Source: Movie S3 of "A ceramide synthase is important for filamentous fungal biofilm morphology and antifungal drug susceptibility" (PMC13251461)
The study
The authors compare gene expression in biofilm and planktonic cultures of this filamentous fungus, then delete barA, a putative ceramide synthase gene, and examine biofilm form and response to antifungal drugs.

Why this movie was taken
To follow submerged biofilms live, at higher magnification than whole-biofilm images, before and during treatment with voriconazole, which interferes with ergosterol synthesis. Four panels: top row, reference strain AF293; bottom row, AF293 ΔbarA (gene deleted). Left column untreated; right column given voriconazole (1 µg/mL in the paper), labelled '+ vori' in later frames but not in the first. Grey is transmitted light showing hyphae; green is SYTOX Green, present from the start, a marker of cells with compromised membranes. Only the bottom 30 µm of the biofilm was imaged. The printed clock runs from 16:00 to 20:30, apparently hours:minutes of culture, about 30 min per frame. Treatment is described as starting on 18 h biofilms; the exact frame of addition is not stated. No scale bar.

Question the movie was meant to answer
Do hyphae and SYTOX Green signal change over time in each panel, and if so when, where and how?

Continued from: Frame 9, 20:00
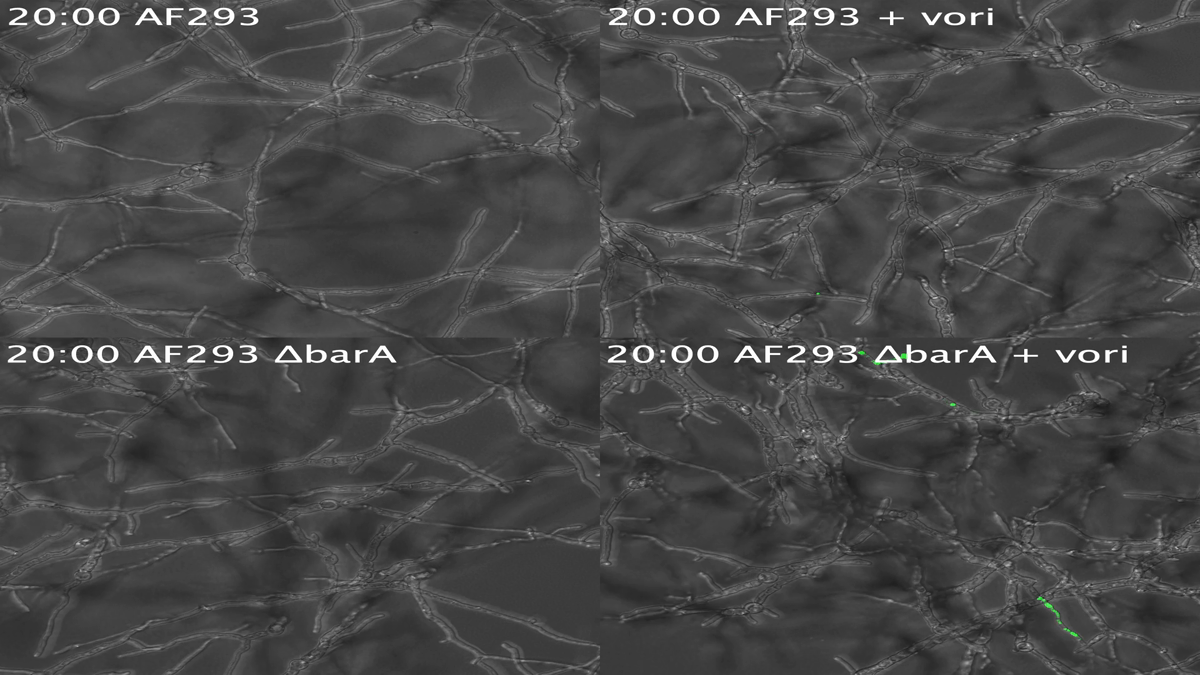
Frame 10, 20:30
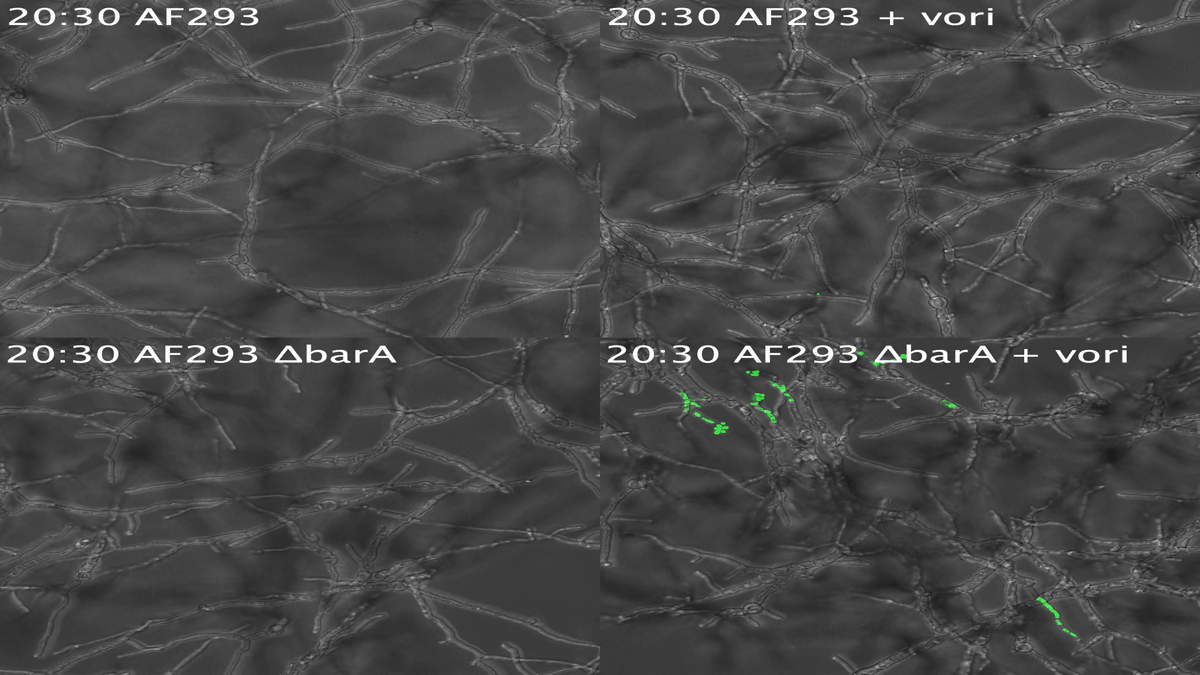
Membrane failure has accelerated in voriconazole-treated ΔbarA: within half an hour the stained area has nearly quadrupled, as several short branches beside the upper dense branching region, all dark at 20:00, filled with SYTOX-positive bodies. Rows of bodies fit nuclei along multinucleate compartments. Rounded clusters sit at or just beyond former branch tips, suggesting that apices burst and turgor expelled nuclei and cytoplasm, though rupture itself was not caught. Sudden expulsion of cytoplasm is one known way voriconazole-treated A. fumigatus hyphae die (PMC6078979).

One of these tips belonged to a side arm that had been lengthening up to 20:00. A growing apex is a plausible weak point because its wall is young and new membrane is being added while normal sterols are scarce. Another arm of the same branching hypha stays dark, perhaps protected by a plugged septum. Older stained sites persist, and the point that appeared at 20:00 has spread into a patch.

Treated AF293 retains only its isolated point, and both untreated biofilms lack signal although their tips have been arrested for over two hours. Starvation alone therefore explains this poorly; combined sterol and sphingolipid disruption is likelier, though one field cannot prove synergy.

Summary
Aspergillus fumigatus hyphae grow at their tips, where secretion adds membrane and wall, and branch from older compartments. All four young mycelia extended from 16:00, most modestly in the AF293 field to be treated, and ΔbarA still made polarised hyphae and branches. By 18:00 growth in the imaged base had nearly stopped in both AF293 panels and in untreated ΔbarA, probably from a shared limit such as low oxygen or nutrients. Treated ΔbarA did not stop: its tips advanced at less than half their earlier rate and new short branches kept emerging.

Voriconazole blocks Cyp51 and so should lower ergosterol; BarA loss should alter sphingolipids. SYTOX Green reports when the membrane barrier fails. The "+ vori" label appeared at 17:00, when all fields also shifted slightly, as if handled. Treated ΔbarA showed only a faint trace until two sites stained strongly at 19:30. Another followed by 20:00, and by 20:30 several short branches had failed. Treated AF293 kept one isolated point. Combined sterol and sphingolipid disruption fits this pattern but remains an inference.

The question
Largely answered for this field. Treated ΔbarA was dark through 18:00, faintly marked at one site at 18:30 and 19:00, stained at separate hyphae at 19:30, and by 20:30 had nearly four times the stained area of 20:00. Treated AF293 showed only one point from 17:00 onward, and untreated AF293 none. Untreated ΔbarA had a row of points at 18:30 and 19:00, almost gone by 19:30. Hyphae lengthened mainly between 16:00 and 17:30, then arrested everywhere except treated ΔbarA. The companion movie in CEA10 repeats the strain difference: treated ΔbarA stains from 18:30 and spreads widely, its parent stays essentially dark, and untreated ΔbarA has one stained branch. Fields are few, starting density differed, and only the bottom 30 µm was imaged. Wild-type hyphae in other work survived at least 2.5–3 h of voriconazole (PMC6078979), so later death in treated AF293 cannot be excluded.

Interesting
First, rounded SYTOX clusters at or beyond treated ΔbarA branch tips at 20:30, one on an arm that had been growing until 20:00, could be nuclei expelled by apical bursting. Moderate confidence, since no rupture was caught. In other work, azoles induce wall carbohydrate patches and expulsion of cytoplasm in A. fumigatus (PMC6078979), and loss of the Bar1 ceramide synthase removes the sterol-rich tip domain in Fusarium graminearum (PMC3084840). Minute-scale imaging with labelled nuclei, a wall stain and osmotic support would test this.

Second, the stretch stained at 19:30 kept its limits for an hour beside dark neighbours, suggesting that plugged septa contain injury. Moderate to low confidence, because septa were not resolved. Labelled Woronin bodies, and ΔbarA lacking HexA, would show whether plugging limits spread.

Third, treated ΔbarA was the only biofilm whose basal hyphae kept growing, and the only one that died widely. Continued growth may expose hyphae to the drug, because new membrane must be made without normal sterols, while arrested AF293 hyphae may be sheltered. Low confidence, because the field may simply have been less depleted, and untreated arrest and genotype are confounded. Adding drug before or after arrest, with oxygen controlled and sterols and sphingolipids measured, could separate these causes.

